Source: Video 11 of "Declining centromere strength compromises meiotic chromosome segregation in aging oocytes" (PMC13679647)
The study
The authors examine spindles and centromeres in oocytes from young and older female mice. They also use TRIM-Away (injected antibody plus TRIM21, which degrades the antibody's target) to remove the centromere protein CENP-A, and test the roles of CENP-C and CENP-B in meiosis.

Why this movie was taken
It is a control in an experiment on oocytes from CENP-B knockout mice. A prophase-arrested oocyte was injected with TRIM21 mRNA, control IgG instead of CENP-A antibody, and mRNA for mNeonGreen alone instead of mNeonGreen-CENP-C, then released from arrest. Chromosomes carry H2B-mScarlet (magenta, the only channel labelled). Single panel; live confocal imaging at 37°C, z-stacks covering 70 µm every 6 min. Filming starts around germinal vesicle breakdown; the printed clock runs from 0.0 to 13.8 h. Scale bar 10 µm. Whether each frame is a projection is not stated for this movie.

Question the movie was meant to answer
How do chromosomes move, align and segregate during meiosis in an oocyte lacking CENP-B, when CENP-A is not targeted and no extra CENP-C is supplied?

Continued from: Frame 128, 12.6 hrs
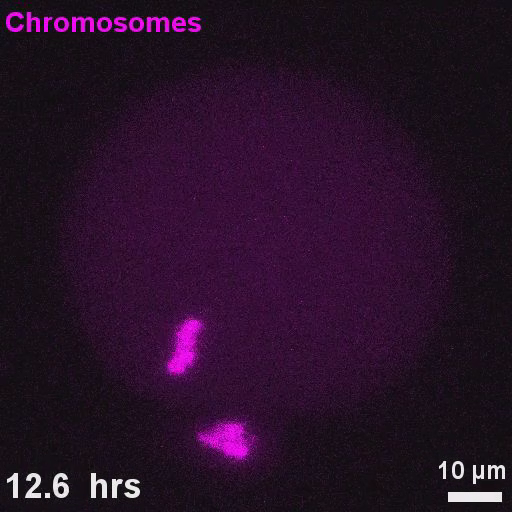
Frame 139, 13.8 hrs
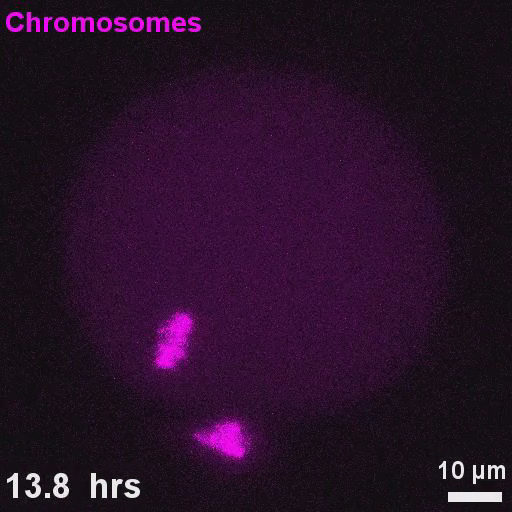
The oocyte holds its chromosomes at the metaphase II equator to the end of the movie, with no sister separation. The plate stays about 11–12 µm long and 4–5 µm wide, and notches appear and fill, including one on a flank at 13.8 h. These are probably dyads shifting slightly within a maintained spindle. The plate rocks by about 10° and moves about 2 µm sideways while the polar body chromosomes barely shift, so the spindle has probably drifted a little within the oocyte.

Alignment has now lasted about 2.7 h, which strengthens the reading of an Emi2-dependent arrest, although cyclin B and APC/C are not measured. The polar body chromosomes remain in their wedge.

In this oocyte without CENP-B, chromosomes therefore congress, segregate homologues without a visible laggard, and realign. CENP-A chromatin probably sustains enough CENP-C and kinetochore function for this. One oocyte cannot exclude subtle attachment errors or aneuploidy, and segregation of sisters in meiosis II is not tested.

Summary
An oocyte segregates chromosomes by building kinetochores on centromeres, attaching them to a spindle, and positioning that spindle for an unequal division. This oocyte condenses its chromatin by about 0.8 h, disperses its bivalents around 1.1–1.5 h and gathers them into a band by 2.7 h. Bivalents then leave and rejoin the band for hours, probably while attachments are corrected. From about 4.8 h the chromosomes travel together toward the cortex, probably by actin-driven spindle migration.

A metaphase-like plate forms by 8.6 h and begins to open about six minutes later. By 8.8 h homologues form two sets, which reach 23 µm apart by 9.0 h, and the outer set most likely enters a polar body. The retained chromosomes cluster, scatter at 10.0–10.2 h, regather by 10.4 h and hold a metaphase II-like plate from about 11.1 to 13.8 h. The polar body chromosomes remain a discrete mass. Spindle, kinetochores and cell-cycle regulators are inferred throughout.

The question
The movie answers this partly: clearly for bulk chromosome movement, but not for accuracy. Without CENP-B, and with CENP-A untargeted, chromosomes congress (2.7–8.6 h), homologues separate with no visible laggard or bridge (8.7–9.0 h), and the retained set realigns (10.2–11.1 h) and stays aligned to 13.8 h. CENP-B is therefore not essential for these steps in this oocyte.

The study's matched movie, with CENP-A removed from a CENP-B knockout oocyte (Video 13), looks very different: several bivalents are still off the equator when anaphase begins at about 6.4 h, chromatin trails between the sets, and the retained chromosomes never form a plate by 13.9 h. CENP-A chromatin is therefore the likely support here, though neither CENP-A nor CENP-C is visible.

Anaphase I is later here (8.7 h), and in the knockout control given CENP-C (about 9.2 h, Video 12), than in three controls not described as CENP-B knockouts (about 6.3–7.4 h, Videos 3, 7 and 17). One oocyte per condition cannot show that lacking CENP-B causes this. Chromosomes cannot be counted, so aneuploidy remains possible, and sister segregation is untested.

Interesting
First, the last projections are drawn in just before the plate opens: the cortex-facing one mostly by 8.4 h, the centre-facing one by 8.6 h, six minutes before anaphase. It is tempting to think the last misaligned bivalent held the spindle checkpoint on. I doubt it: in other mouse oocytes a rare misaligned bivalent does not stop meiosis I (PMC3898714), and the oocyte in Video 13 enters anaphase with several off the equator. A general maturing of attachments, or coincidence, is more likely. Imaging Mad2 and securin, with and without Mps1 inhibition, would test this.

Second, in early anaphase the inner set moves about 11 µm inward while the outer set barely advances; the outer set then moves about 6 µm outward by 9.0 h, and the inner set follows by about 2 µm. Video 12 shows a similar sequence, whereas Videos 7 and 17 are more symmetric, so it is not universal. Elongation against a held outer pole, then an actin-driven push of the spindle into the cortex after CDK1 falls (PMC6168559), could explain it. The motion is clear, the mechanism uncertain. Labelling spindle poles, membrane and actin, and acutely inhibiting formins, would test it.

Third, meiosis II chromosomes gather in about 12 minutes, against hours in meiosis I. A control with labelled microtubules (Video 3) also goes from a rosette to a plate within about half an hour, so quick regathering does not depend on lacking CENP-B. Shorter distances or faster microtubule capture could explain it; turning may exaggerate it. My confidence is moderate. Three-dimensional tracking with labelled microtubules and kinetochores would separate these.

